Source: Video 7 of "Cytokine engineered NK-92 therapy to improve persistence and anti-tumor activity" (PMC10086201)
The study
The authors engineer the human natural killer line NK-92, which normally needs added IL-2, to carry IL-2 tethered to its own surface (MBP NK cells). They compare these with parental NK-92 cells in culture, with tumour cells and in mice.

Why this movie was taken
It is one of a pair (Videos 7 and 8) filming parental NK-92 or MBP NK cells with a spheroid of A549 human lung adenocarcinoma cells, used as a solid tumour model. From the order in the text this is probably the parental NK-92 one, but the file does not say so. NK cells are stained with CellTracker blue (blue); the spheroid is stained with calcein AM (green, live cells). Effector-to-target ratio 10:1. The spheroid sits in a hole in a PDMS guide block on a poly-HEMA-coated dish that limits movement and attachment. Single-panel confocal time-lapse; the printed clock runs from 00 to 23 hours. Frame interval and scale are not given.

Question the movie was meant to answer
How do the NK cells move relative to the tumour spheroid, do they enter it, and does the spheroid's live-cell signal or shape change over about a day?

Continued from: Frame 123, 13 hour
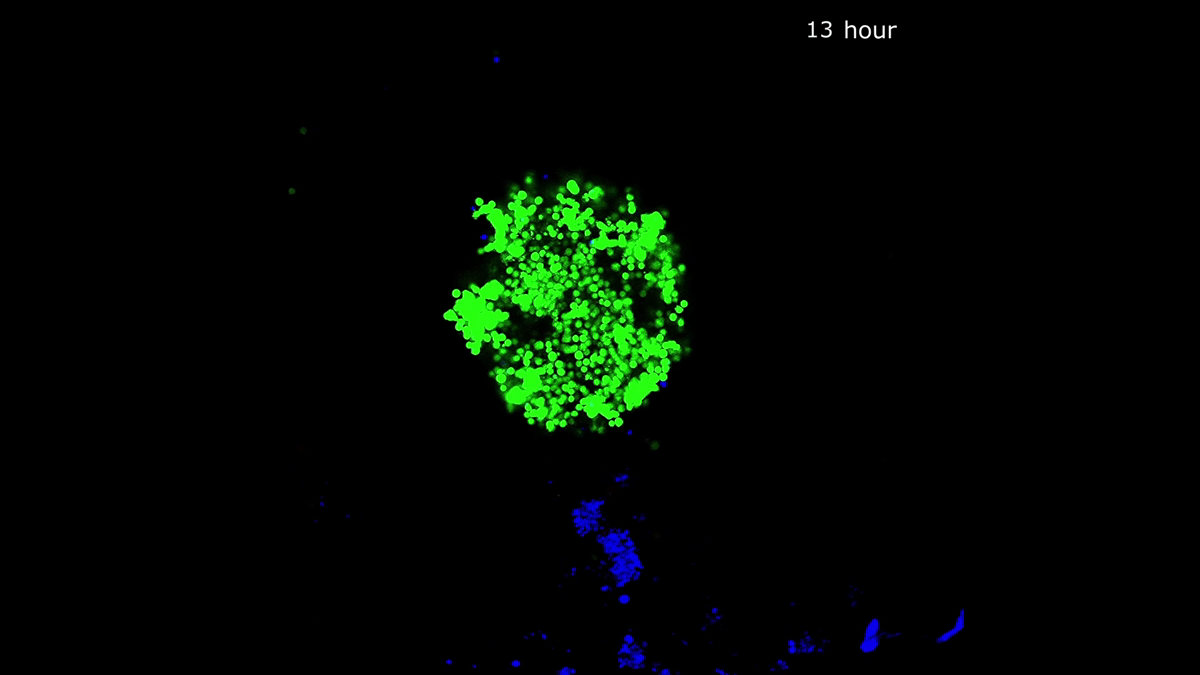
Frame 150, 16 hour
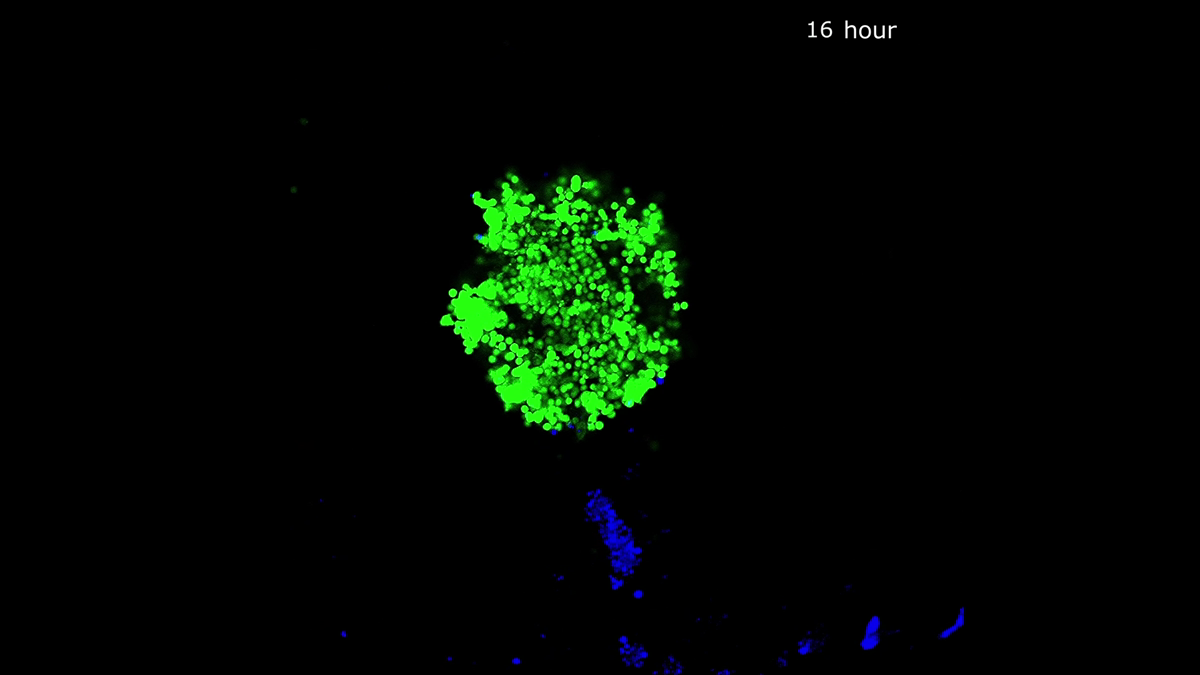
The NK cells finish joining one another while a small number gain a firmer hold on the tumour. By about 15 hours the cluster nearest the spheroid fuses with the column below, and the whole narrows into one slender aggregate. Homotypic adhesion and compaction fit this, though some cells may have left focus; the aggregate still does not reach the A549 cells.

The projection and lower-flank NK cells stay in place, and the notch cell, long separated by a narrow gap, touches and overlaps calcein-positive cells again from 16 hours. The NK signal in the upper interior persists throughout at the same spot among the tumour cells, now for over four hours; that strengthens the case that it is held by the tumour, although a cell above or below would look the same. From about 15:40 another NK signal overlaps a calcein-positive cell at the lower edge of the lower-flank clump. From about the same time, after a brief showing at 14:40, a few NK cells stay at the lower rim, later beside a dim calcein-positive body, possibly a dying target or one out of focus.

The projection broadens again, which argues against the local killing I suggested. The gap in the flank opposite the notch widens without NK cells visible there, so rearrangement or tilting is likelier than attack. Most A549 cells remain alive.

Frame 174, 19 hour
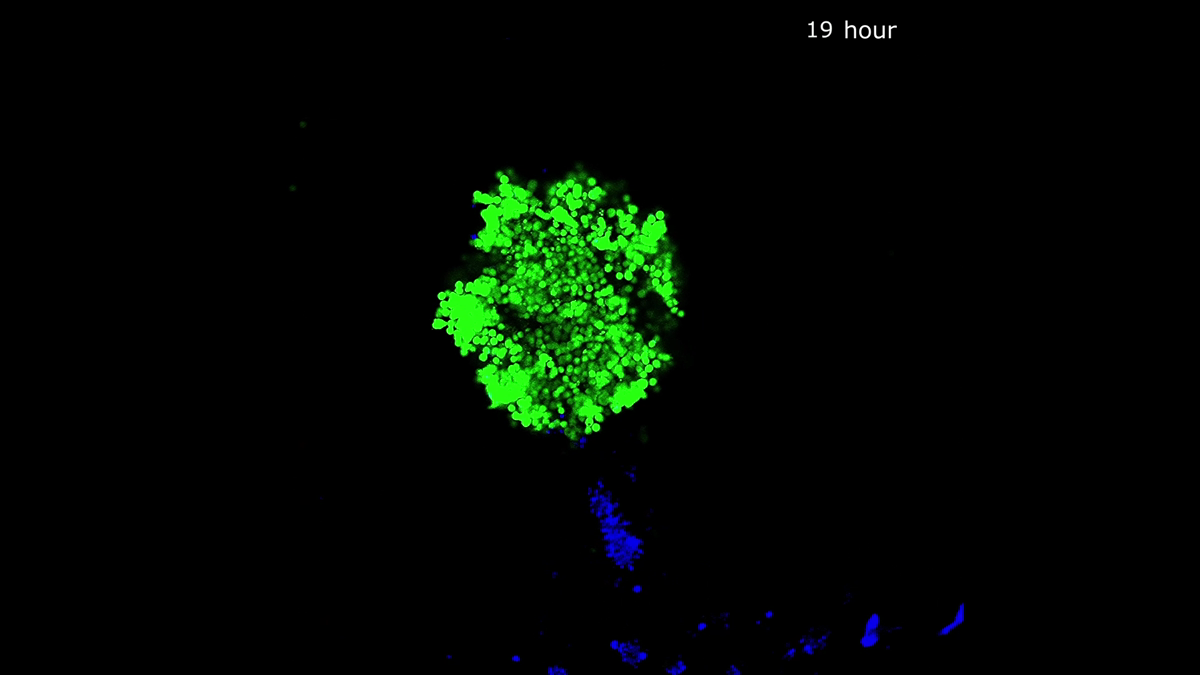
The tumour sheds some NK contacts and gains others, and its cells stay alive. The lower-flank NK cell, which I had judged attached, shifts slightly along the margin and is gone from the section by 18 hours, after some eight hours in place, so that grip was reversible or the cell moved in depth. The A549 cells it leaves behind keep their calcein. The NK signal overlapping the lower edge of the same clump also weakens. The upper-interior NK signal is bright until 18 hours, then dims but can still be made out at the same spot at 19, so the cell has more likely sunk from the section than left. The notch cell remains against calcein-positive cells, still without a visible kill.

At the lower rim, about three NK cells keep station throughout, apart from one image near 18:20 when NK signal dips across the field. At 19 hours further cells gather at the dim calcein-positive body there. They could be engaging a dying target, but that grouping is too recent to call an attack.

Below the tumour, the NK aggregate becomes ragged at its upper end while staying compact lower down. Loosening adhesion, IL-2 shortage or a focus change could cause this; the transient dimming favours focus. Its cells still do not visibly stream toward the tumour.

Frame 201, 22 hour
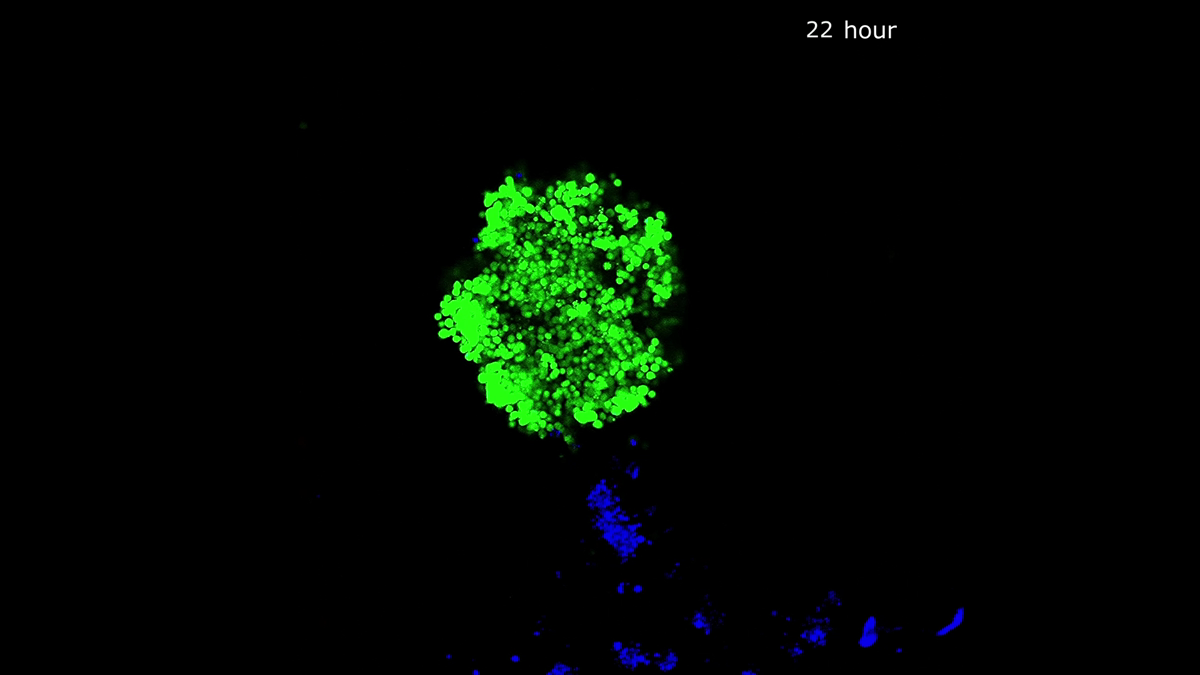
The tumour nears the end of the day still largely alive, with NK contact confined to a few places at its edge. The closest thing to a kill is at the lower rim. By 20 hours the NK signals gathered at its tip have mostly receded, and a bright calcein-positive cell stands out there. It stays bright to about 20:40, then loses more than half its signal by 21:20 with NK signal beside it, and the spot stays dimmer. Perforin-mediated membrane damage would release calcein this way. The rest of the tumour shows no matching focus change, but the cell shifts as it dims, so it could have turned or sunk out of the section. Its earlier brightness argues against my suggestion that NK cells were engaging an already dying target, if it is the same cell.

The notch NK cell holds on beside calcein-positive neighbours, and a faint one stays at the upper rim, but the projection cell is gone from about 19:40. Faint upper-interior NK signal flickers near its old place and does not establish entry. The looser cells opposite the notch shift without visible NK cells, favouring rearrangement or tilting.

A few NK cells still lie between aggregate and tumour. They could be detaching toward the tumour, but the aggregate remains compact enough that homotypic adhesion still dominates.

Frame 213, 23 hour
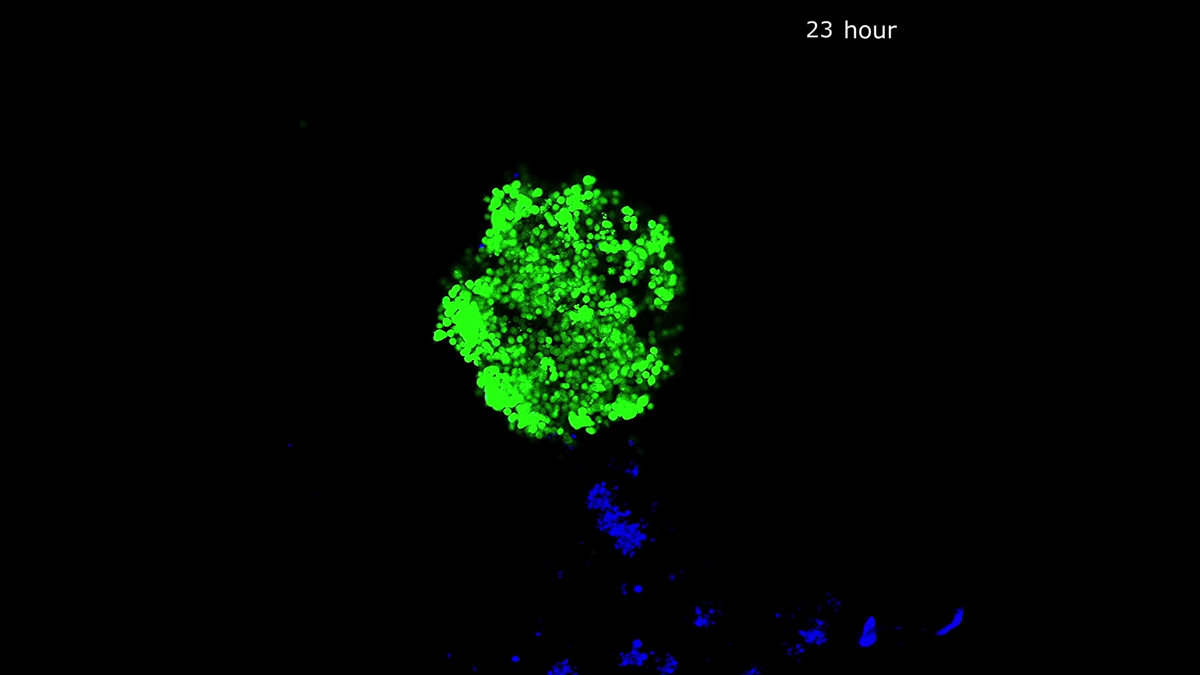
The encounter ends in the same stalemate: the A549 cells remain a coherent, mostly calcein-retaining mass, so most still have intact membranes after about a day. The tumour's outline now encloses about a third more area than at the start, through growth, flattening or looser packing, with no sign of erosion. The notch NK cell keeps its hold without entering or visibly killing its neighbours. A few dim tumour cells become clearer between it and the side lobe, probably by moving into focus.

At the lower rim, NK signals stay around the faint calcein body, which persists. A perforin-lysed cell would be expected to lose its calcein fairly soon, so this lingering dye weakens my closest case for a kill; partial leakage or a position out of focus fits better. NK signal shows again in the upper interior in the last images, at the place occupied for hours earlier, so one cell may have been lodged there much of the day; inside, above or below remains undecided.

The NK aggregate stays beneath the tumour. The space between them has roughly halved since midday of the recording, but mainly because the tumour's lower edge has moved toward it. Sparse contact probably limited attack here, but this movie alone cannot show whether IL-2 shortage contributed.

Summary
NK cells kill by contact: they must reach a target, form a synapse and deliver perforin and granzymes. In this movie that first step largely failed. At 00 hours about 350 NK signals lay dispersed around a calcein-retaining A549 spheroid; by 03 hours about three quarters had left the section, and the rest lay mostly below the tumour. Cells beneath it shifted away together and then slowed, suggesting settling or flow more than chemotaxis. From about 05 to 09 hours the remaining NK cells gathered into clusters, and by about 15 hours the nearest had fused into a slender aggregate. This fits homotypic adhesion, probably helped by the non-adhesive dish. The aggregate never reached the tumour.

A few NK cells held the tumour for hours: one in the notch above the side lobe from 4 hours to the end, one on the lower flank from about 9 to 17:40. Neighbouring A549 cells mostly kept their dye. The spheroid stayed coherent and its outline grew by about a third. No death was confirmed.

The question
The movie answers partly. NK cells did not accumulate on the tumour: only about 1 to 5% of visible NK signal lay outside but near the margin at any sampled time. Entry was not established. Two NK signals kept fixed places within the outline, at about 2 to 5 hours and 12:20 to 18:00, the second reappearing in the last images, but a single section cannot separate inside from above or below. The spheroid kept its calcein overall, while individual cells became dimmer and its outline larger and more irregular.

In the partner movie, NK cells already clumped near the tumour at the start attach to it: the share of visible NK signal close to its margin rises from under 10% to about 60%, and tumour calcein falls by about half as gaps open. That contrast makes weak attack here look like a real difference and agrees with this being the parental line. It does not prove identity or IL-2 shortage, since starting positions, staining and possibly display settings differ, and there is no NK-free control.

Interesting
First, the NK cells aggregated beside live targets. I am fairly sure of the clustering, unsure of its cause or effect. Clustering alone does not prevent attack, because the partner's clumps settle on the tumour. In other work NK clusters share captured IL-2 and gain activation, partly through LFA-1 (PMC5225448), so clusters lacking IL-2 might adhere without being armed. Adding IL-2 to this setup, with target-free wells and matched starting positions, would test it.

Second, the notch NK cell stayed almost 20 hours beside calcein-positive neighbours, at times half a cell width away. It could be inhibited, exhausted of granules or merely trapped. In other work IL-2-activated NK cells kill better and bind targets longer than resting ones (PMC3945532), so lasting contact without a kill is notable. Imaging actin, lytic granules, CD107a and a membrane-integrity dye in three dimensions would distinguish these.

Third, the tumour's outline grew steadily by about a third, while its centre changed from dark gaps among bright cells to a fuller field of dimmer ones. Proliferation diluting the dye among daughter cells, flattening, looser packing with dye leakage, or a shifting section could each do this. My confidence in the cause is low. Z-stacks of nuclear-labelled spheroids without NK cells would test it.

